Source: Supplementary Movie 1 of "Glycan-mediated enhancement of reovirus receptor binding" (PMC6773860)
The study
The authors use atomic force microscopy, biolayer interferometry and confocal single-particle tracking to study how the reovirus attachment protein σ1 binds two cell-surface receptors, α-linked sialic acid and JAM-A.

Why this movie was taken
It follows single virions of T3SA+, a strain that can bind sialic acid, on a living monolayer of two co-cultured hamster cell lines, without added free sialic acid (Neu5Ac). CHO-JAM-A cells carry sialic acid and are unlabelled; Lec2-JAM-A cells are deficient in it and express mCherry-actin (red). Both express human JAM-A. Virions carry Alexa Fluor 488 (green); grey is the transmitted-light (PMT) signal. Drawn-on tracks are black for virions on CHO-JAM-A cells and white for those on Lec2-JAM-A cells. Single panel, confocal, focus kept on the upper cell surface, room temperature, cells chilled on ice beforehand. Recording began immediately after virus was added: one frame per 13.32 s, about 30 min in total. No clock or scale bar is visible in the frames seen.

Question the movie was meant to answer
How do individual virions behave on the surface of each of the two cell types?

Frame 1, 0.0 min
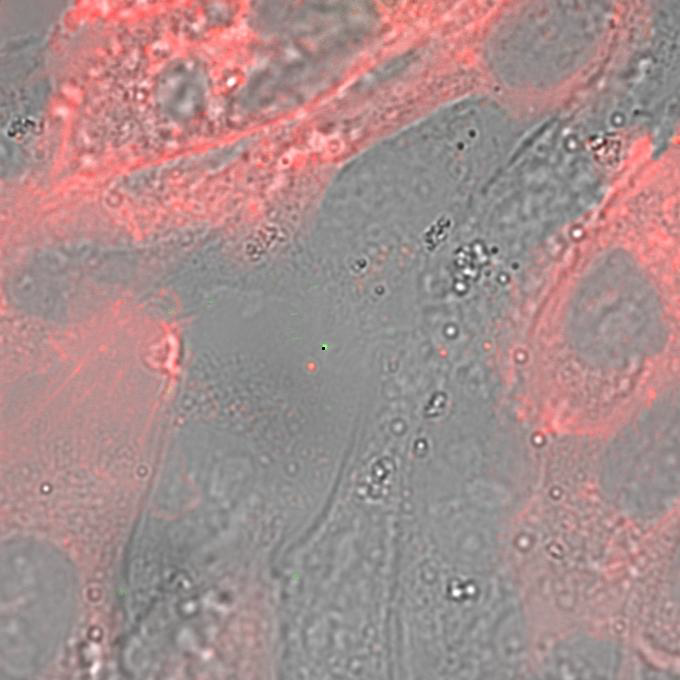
Reovirus attaches to cells through σ1, a trimeric filament at the vertices of its capsid. In type 3 strains such as T3SA+, earlier structural work places sialic acid binding in the σ1 body and JAM-A binding in its head. Sialic acid is abundant and bound weakly, so it is thought to catch virions first and hold them near the membrane until σ1 heads find the scarcer, tightly bound JAM-A. Further contacts then anchor the particle before integrin-assisted endocytosis.

This monolayer tests that first step. Both cell types display JAM-A, but Lec2-JAM-A cells cannot properly sialylate their surface, so differences in virion capture or mobility should mainly reflect sialic acid, though the lines could differ in other ways.

Binding has barely begun. The cells are spread and in contact: Lec2-JAM-A cells show mCherry-actin in fibres and along their edges, with nuclei excluded, while unlabelled CHO-JAM-A cells lie between them. Only a few Alexa 488 virions are present. One, on the central CHO-JAM-A cell, already carries a black track mark; no Lec2-JAM-A cell carries a tracked virion. Faint signal nearby, smeared into short dashes, may be virions still diffusing in the medium, moving during the scan. One frame cannot show whether the tracked virion is bound firmly or still moving.

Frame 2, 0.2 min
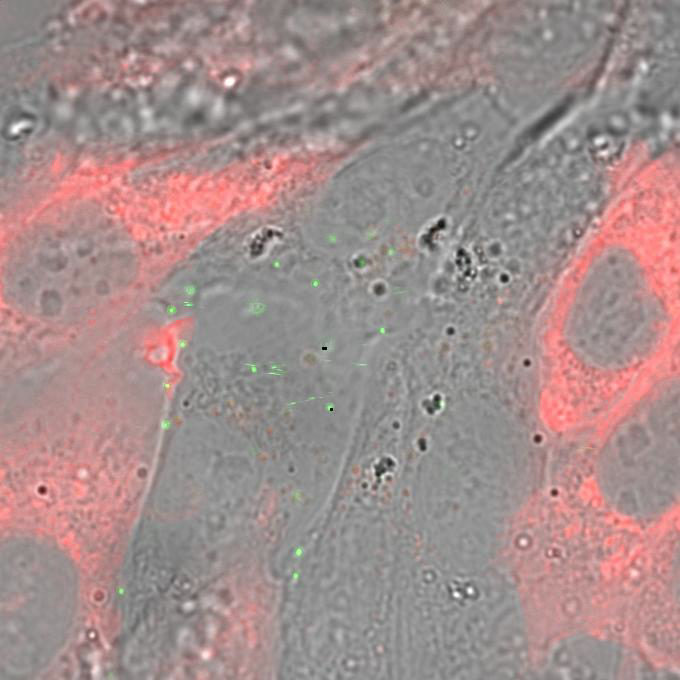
Virions are now landing on the CHO-JAM-A surface within seconds, as expected if abundant sialic acid gives σ1 many weak first footholds. About a dozen or more compact Alexa 488 spots now lie on the central CHO-JAM-A cells or along their borders, and a second virion has gained a track. The focal plane has also shifted, so part of the increase, and the apparent loss of actin fibres, need not be biological.

The particles are in different states. Compact spots held still while being scanned, whereas dashes spread over successive scan lines are virions still moving, in the medium or loosely along the membrane. The first tracked virion has hardly shifted, and two spots at cell borders have kept their places, suggesting some contacts already last 13 s.

The interiors of Lec2-JAM-A cells remain nearly bare despite their JAM-A. Virions at mixed borders cannot be assigned to either cell; JAM-A, which concentrates at junctions in other epithelia, might help hold them there.

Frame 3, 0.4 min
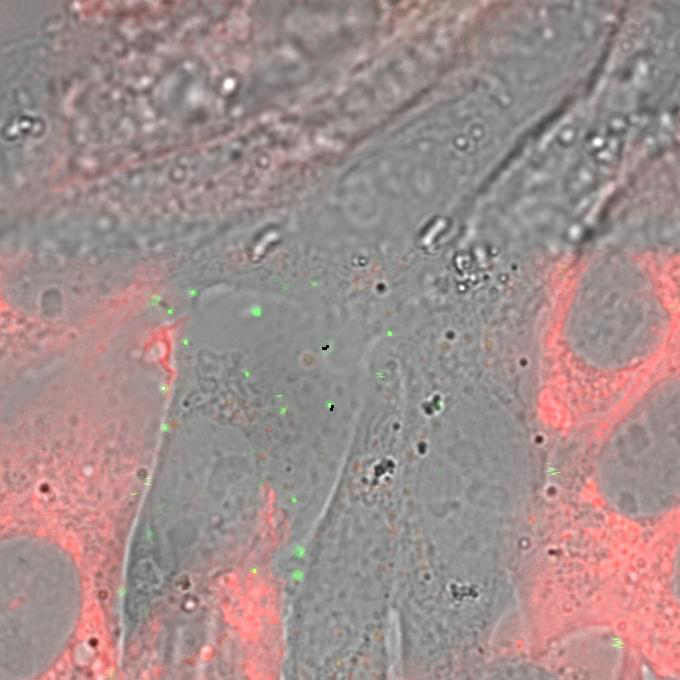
Early contacts are now holding: most virions that landed in the first seconds have stayed on the surface, while other particles keep arriving or passing by. About ten Alexa 488 spots can be matched to the previous frame, on the CHO-JAM-A cells and along their borders with Lec2-JAM-A cells, most displaced only slightly. The two black tracks remain very short, so those virions are confined over this interval. Several weak σ1–sialic acid bonds, perhaps already joined by JAM-A, could restrain them this way; the frames cannot separate the two receptors.

Virions also reach the Lec2-JAM-A cells. Two appear over those on the right as stacked dashes, so they were moving during the scan, loosely attached or still in the medium. A compact spot lies on a Lec2-JAM-A lobe between CHO-JAM-A cells, but its binding is untested.

Spots missing from the upper region do not show detachment, because focus changed partway through the scan.

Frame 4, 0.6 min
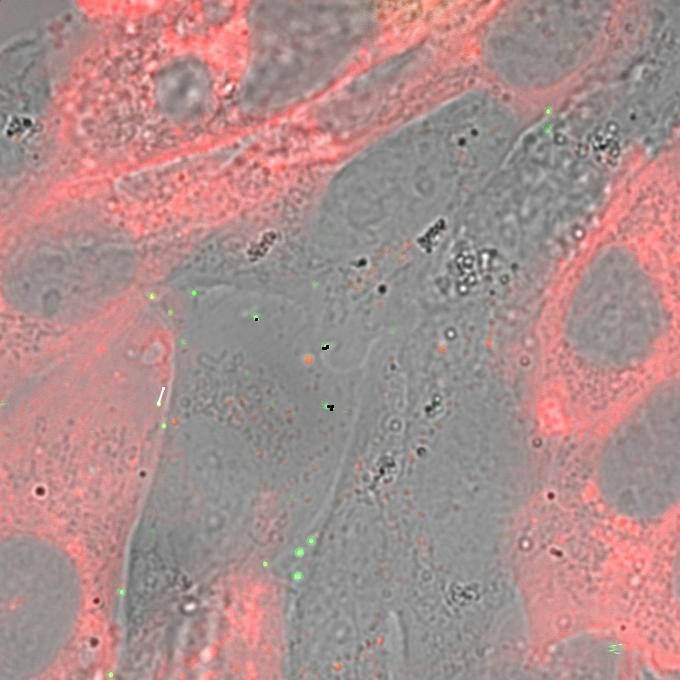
A difference in mobility is starting to show: virions on the CHO-JAM-A cell stay confined, while the first one tracked on a Lec2-JAM-A cell slides along its margin. That virion's white track spans roughly a sixth of a nuclear width in 13 s, whereas the two older black tracks have barely grown and a third virion, now tracked over the smooth upper end of the central CHO-JAM-A cell, moved less. Without sialic acid, σ1 has fewer simultaneous footholds, so a virion held by few JAM-A contacts could probably drift with its receptor or hop. One step at a mixed border is weak evidence, however, and a neighbouring virion on the same border stayed put, as did a pair at the lower junction.

With the upper region back in focus, the Lec2-JAM-A cells there are nearly bare, supporting poor capture. Another virion over a right-hand Lec2-JAM-A cell still appears as stacked dashes, so it is still mobile, if it is the same particle. Several CHO-JAM-A spots faded or vanished, through release or focus.

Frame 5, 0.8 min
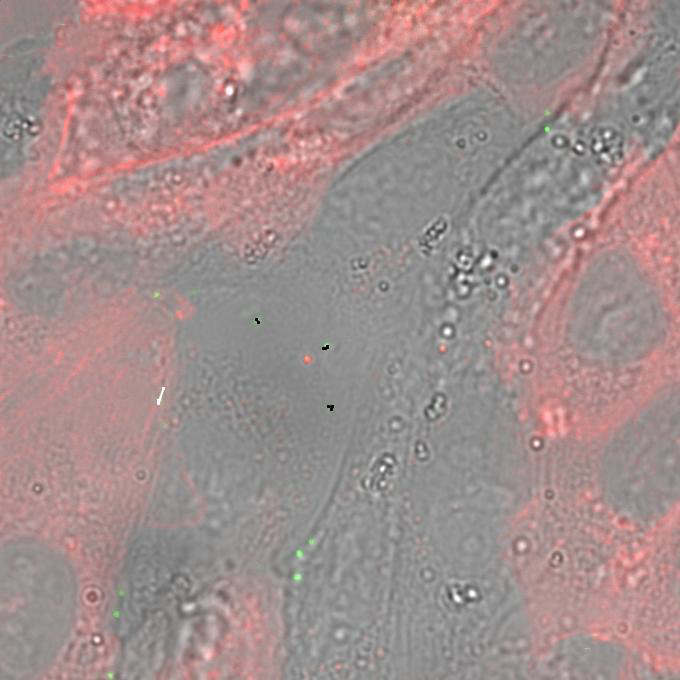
The longest-held virions remain anchored, and the mobility difference suggested at 0.6 min gains no support here. The virion that had slid along the Lec2-JAM-A margin has barely added to its white track, so its movement looks like one step followed by a pause, perhaps a brief hop between JAM-A contacts or drift before a further bond formed. The three black tracks on the CHO-JAM-A cell have also hardly grown, so over these 13 s both cell types appear to confine their tracked virions.

Three virions at the lower junction and two at the upper-right border keep their places, showing that contacts there outlast one interval. One further spot appears on the lower-left mixed border, either newly arrived or newly in focus. Several virions along the left border are missing or dimmer, but the focal plane moved, as the reversed contrast of the cell granules shows, so this is not evidence of detachment. The Lec2-JAM-A interiors still hold no clear stable virions. The moving particle at lower right is no longer seen clearly.

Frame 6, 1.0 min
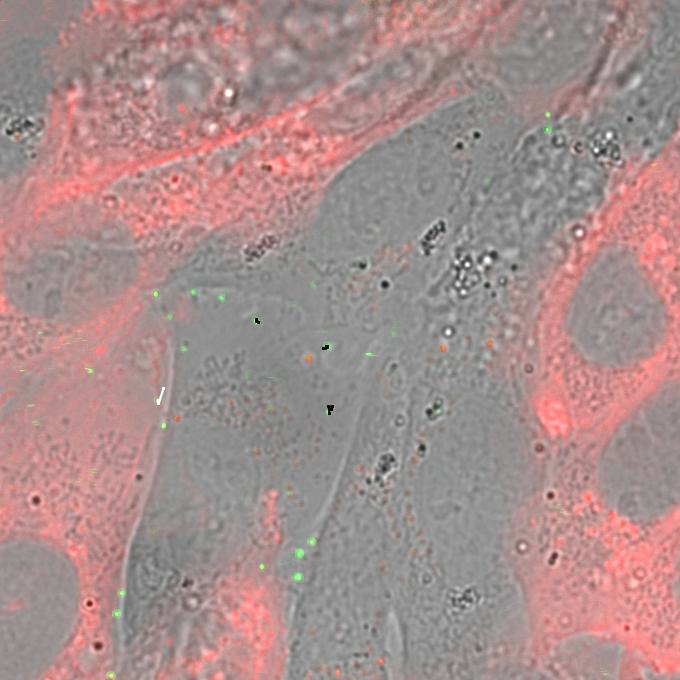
Contacts along the CHO-JAM-A borders are persisting, while virions reach the Lec2-JAM-A surface without clearly settling on it. Virions have reappeared along the left mixed border as the focal plane returned, which supports the earlier reading that their loss was optical rather than release; some could be new arrivals. The three at the lower junction and the pair at the upper-right border are still in place, and another compact spot now lies near a Lec2-JAM-A lobe.

Several faint dashes are scattered over the left Lec2-JAM-A cell, so virions there were moving during the scan. Delivery to this cell is therefore not lacking. JAM-A alone probably captures fewer encounters without abundant sialic acid to slow the particles first, although these virions may simply be in the medium, and a few dashes also lie over CHO-JAM-A cells.

The tracked virions moved little on either cell type, so a mobility difference remains unproven.

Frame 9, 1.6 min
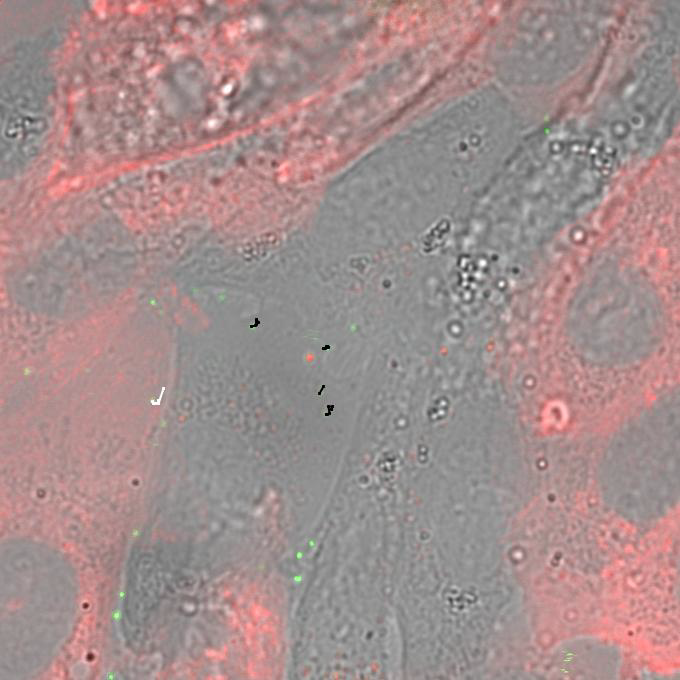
The sialylated surface is capturing new virions and holding them, while contacts on Lec2-JAM-A cells form but look looser. On the CHO-JAM-A cell, one virion landed beside the central track and has stayed compact and nearly still for about 27 s. Another, just gaining a fourth black track, has moved only a short way. Near the first, dashes recur in frame after frame, perhaps one weakly tethered virion still rocking or separate particles passing.

A virion that can probably be followed inside the left Lec2-JAM-A cell was compact while scanned, shifted between frames, then disappeared. That refines my earlier impression that nothing settles there: brief binding seems possible, probably through few JAM-A contacts. Focus had moved by then, so release is unproven.

The white-tracked virion took a small turn inward, no larger than the latest wander of one CHO-JAM-A virion. Mixed borders remain the steadiest sites: the lower-junction trio persists, and one newcomer on the left border has held.

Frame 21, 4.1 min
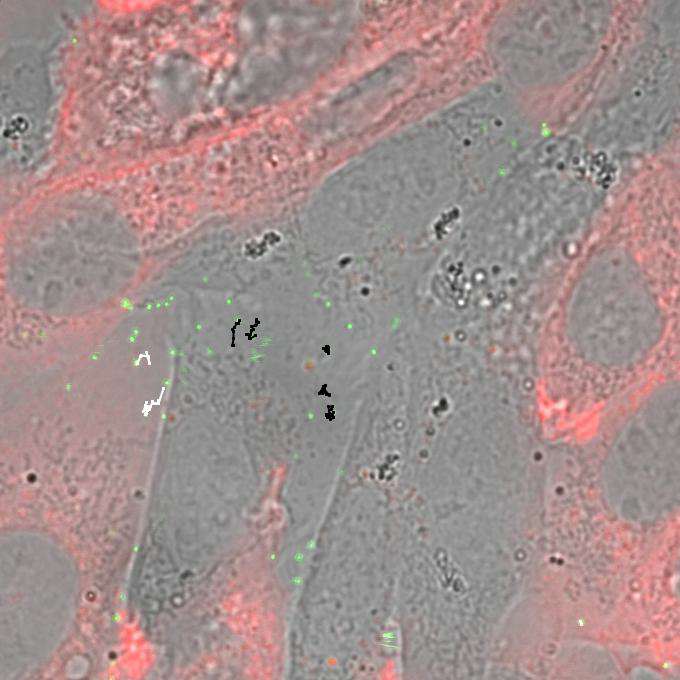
Virions are now accumulating mainly where cells meet. Along the upper margin of the left Lec2-JAM-A cell, two, then three, then four compact virions form a row between 3.3 and 4.1 min, beside a larger bright spot, possibly an aggregate, that has held since 3.3 min. Junctional JAM-A may be trapping them, or sialic acid on the overlapping CHO-JAM-A edge may help. Several more sit on that Lec2-JAM-A cell's corner, which corrects my picture of capture there as only brief, while most other Lec2-JAM-A surfaces stay bare.

Mobility differs within each cell type. Three central CHO-JAM-A virions stay tightly confined, as multivalent binding predicts, but another first tracked at 2.4 min travels in a nearly straight line and then slows, covering about as much ground as either white track. The older white-tracked virion zigzags inward and the new one turns back, suggesting drift with few JAM-A bonds, so a simple contrast of mobile versus fixed does not yet hold.

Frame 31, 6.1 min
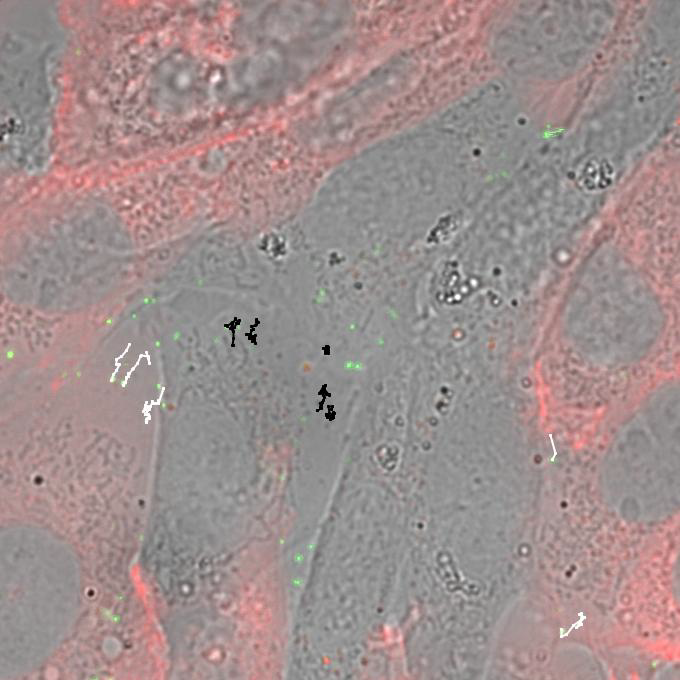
Virions on the left Lec2-JAM-A corner now seem to be carried as much as they diffuse. The two upper white tracks lengthen steadily inward, nearly in parallel, and the large bright spot on that corner, if it is the same one, shifts the same way while the mixed border moves inward. Retraction or cortical actin flow, perhaps coupled through JAM-A's cytoplasmic tail, would explain this, so I read too much diffusion into that track's early turn. The older white-tracked virion nearby creeps the same way, but more slowly.

Elsewhere, Lec2-JAM-A virions move more abruptly. The lower-right one wandered within a small patch, then stepped about a fifth of a nuclear width by 5.7 min, and a newcomer at the right-hand margin has taken two steps. Brief breaking and remaking of few JAM-A bonds could produce such hops.

On CHO-JAM-A cells, the earlier straight mover now only jitters around its endpoint, probably held by added σ1 contacts. One central virion wandered farther, but the others remain confined, so the mobility contrast gains support, though not uniformly.

The lower-junction trio does not move, but from 4.3 to 4.9 min it blurs while many CHO-JAM-A surface virions stay sharp, and it lies in a smooth wedge between a Lec2-JAM-A lobe and a CHO-JAM-A edge. It probably sits lower, perhaps on exposed substrate. That lobe's mCherry-actin process, which had pushed up between the CHO-JAM-A cells, widens and loses its dense actin by 6.1 min.

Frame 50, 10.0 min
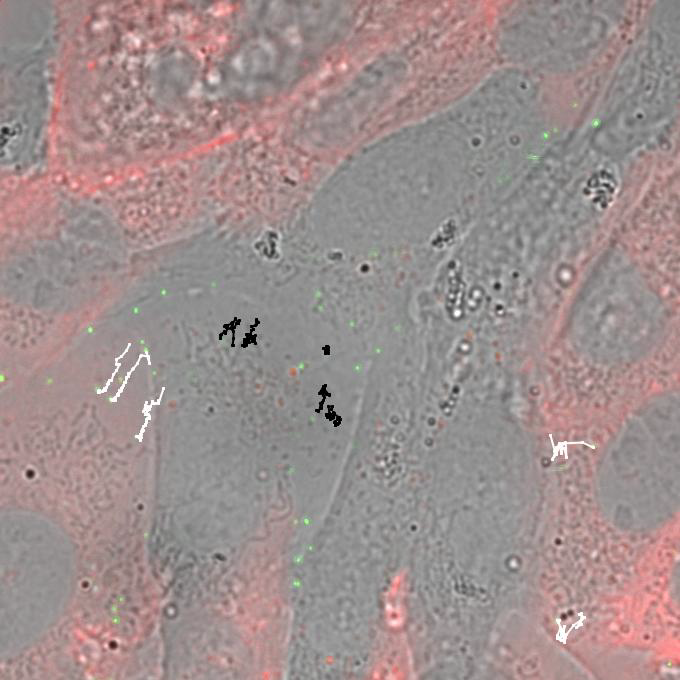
Cortical carriage now explains the left Lec2-JAM-A corner better. Both upper white tracks keep lengthening inward along nearly parallel paths, the bright spot shifts roughly the same way, and the older white-tracked virion keeps creeping in that direction, so all three tracked virions share it. A granule deeper in the cell moves less and not the same way, which favours retraction or retrograde flow of the cortex, probably coupled to JAM-A, over movement of the whole cell. Viruses on other cells are known to drift when their receptors couple to retrograde actin flow (PMC2777510).

The right-hand Lec2-JAM-A virion behaves differently: it shuttles within a small patch until about 9.6 min, then runs toward the nucleus by 10.0 min. That fits a few JAM-A bonds failing and reforming, though transient corralling by cortical actin could also explain it. The lower-right virion mostly jitters near the end of its long step.

On CHO-JAM-A cells, one tracked virion stays almost fixed while others creep slightly, consistent with more σ1 contacts. A virion seen at the upper-right border since 6.7 min holds its place, and the lower-junction group has gained members.

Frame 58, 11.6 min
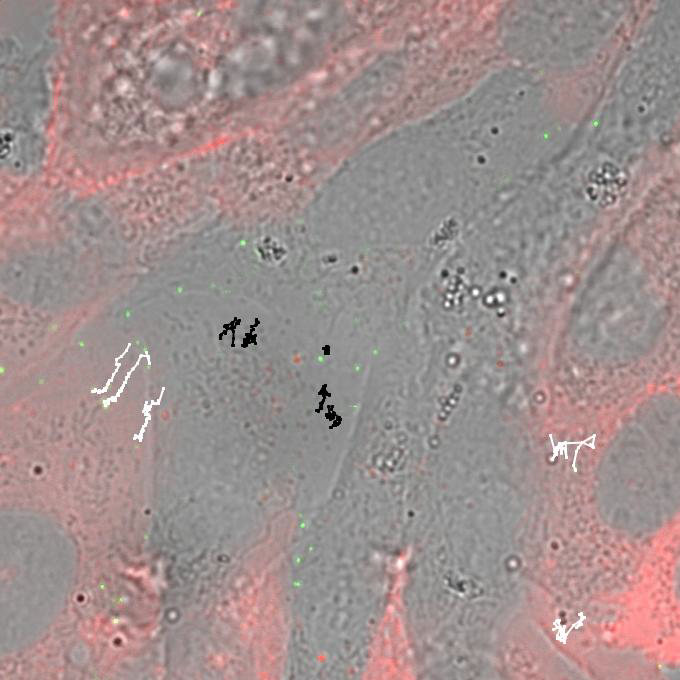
The right-hand Lec2-JAM-A virion alternates pauses with abrupt steps. It rests near the nucleus, makes a short sideways step by 10.6 min, turns back toward its starting patch by 10.8 min, pauses, then jumps to a new spot by 11.4 min and stays there. The reversal and change of heading argue against steady cortical carriage and fit a virion held by few JAM-A bonds that break and re-form, though cortical corrals remain possible.

On the left Lec2-JAM-A corner, the upper tracks creep only slightly inward, while two untracked virions nearer the upper margin shift broadly the same way, consistent with a shared moving cortex. Actin-rich protrusions on other Lec2-JAM-A edges change shape over this interval, so the cortex is active.

The black tracks scarcely change, but several have no clear Alexa 488 spot at their end, and three of the five have not lengthened since before 10 min. I should therefore count them as confinement only cautiously: tracking may have stopped. The upper-right and lower-junction virions mostly hold their places, but if they sit below the cell surface this says little about σ1 contacts.

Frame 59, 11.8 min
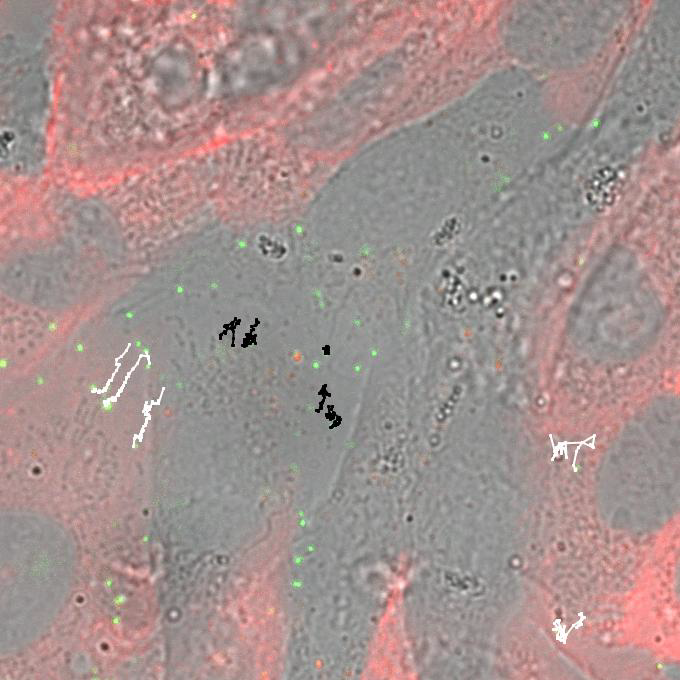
Virions bound along the margins are still holding, and with the virus-bearing surface back in focus, Alexa 488 spots that looked faint 13 s ago are sharp again in nearly the same places. Those along the upper margin of the left Lec2-JAM-A cell, across the adjoining CHO-JAM-A surface and at the lower junction barely shift, so their earlier dimming was optical rather than release. A compact spot now lies at the upper edge of the CHO-JAM-A cell, either newly landed or newly in focus.

On the left Lec2-JAM-A cell, the older white-tracked virion takes another short step in its inward direction while its two tracked neighbours hardly move, so any cortical carriage is uneven. The right-hand virion stays at its new site, still pausing.

Several black tracks remain without a clear spot at their ends despite the better focus. That strengthens the suspicion that tracking stopped, perhaps after release, uptake below the focal plane or bleaching.

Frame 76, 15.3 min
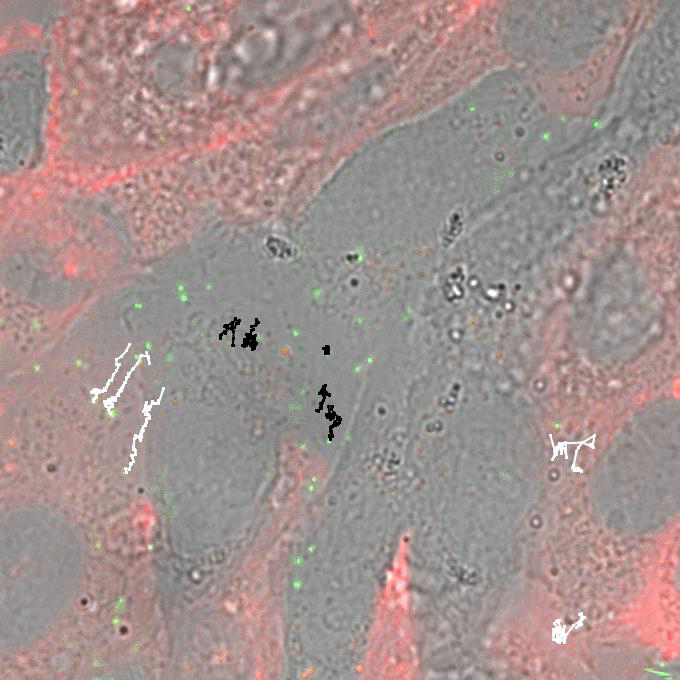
The Lec2-JAM-A cell at the lower junction is pushing an mCherry-actin protrusion between CHO-JAM-A cells, with ruffles near its tip from about 13 min. The three longest-held virions there keep their places, but the two above them seem to have moved forward with its edge, if they are the same particles, so a moving margin may carry or push some bound virus.

On the left Lec2-JAM-A cell, the older white-tracked virion creeps inward in many small steps while its two neighbours barely move. That fits local cortical flow rather than whole-cell movement. The right-hand virion stays paused.

CHO-JAM-A contacts are not uniformly permanent. The lowest black track lengthens and ends at a clear virion, so my suspicion that tracking had stopped does not apply to it. Dashes at 13.5 min precede a new compact virion beside an older one, probably a landing. Two virions near the upper border disappear, one by 12.4 min, while neighbours stay sharp, suggesting release or uptake more than focus.

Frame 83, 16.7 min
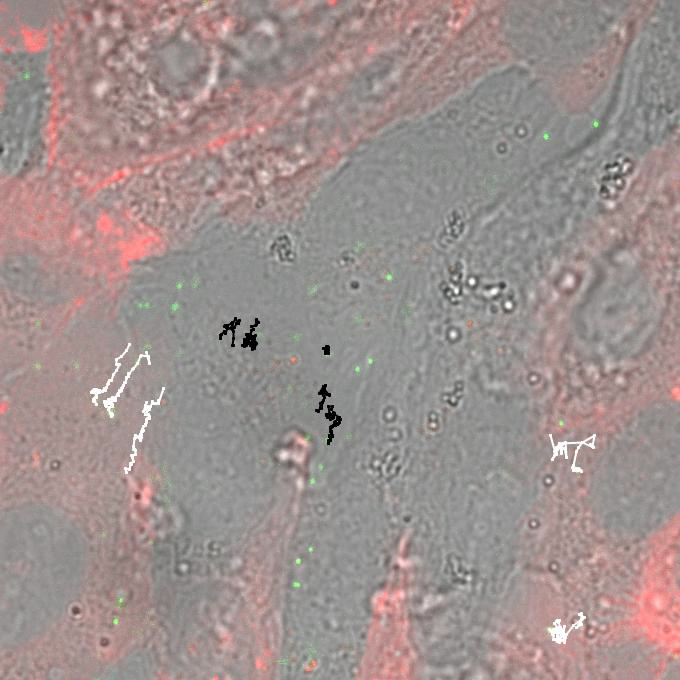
The Lec2-JAM-A cells are remodelling their edges. Above the left mixed border, one gathers mCherry-actin into a lobe facing the CHO-JAM-A cell, clearest from 15.9 min, probably by local actin assembly into a ruffle, though refocusing onto the lobe could add brightness. The lower-junction protrusion has stopped advancing, and its tip thickens into a refractile ruffle, as happens when a leading edge fails to stay attached and folds upward.

Bound virus does not follow as one. Near the left border, one virion creeps about a spot-width or two toward a stationary neighbour while another moves away from it, which fits individual drift or bond exchange better than shared flow. The white tracks barely lengthen, so the inward carriage has paused.

Focus shifts from about 15.5 min and sorts the virions by height. Many on the cell surfaces dim by roughly half, whereas the longest-held lower trio, the upper-right pair, a central CHO-JAM-A pair and the fixed virions low on the left border keep nearly all their brightness. The fixed trio and upper-right pair therefore probably lie lower than the dimmed virions, perhaps on the substrate or under cell margins, which would explain why the trio ignores the ruffling cell beside it. For the same reason, a virion near the upper border that fades by 15.9 min beside sharp neighbours may only have left focus, so its fading is not evidence of release or uptake.

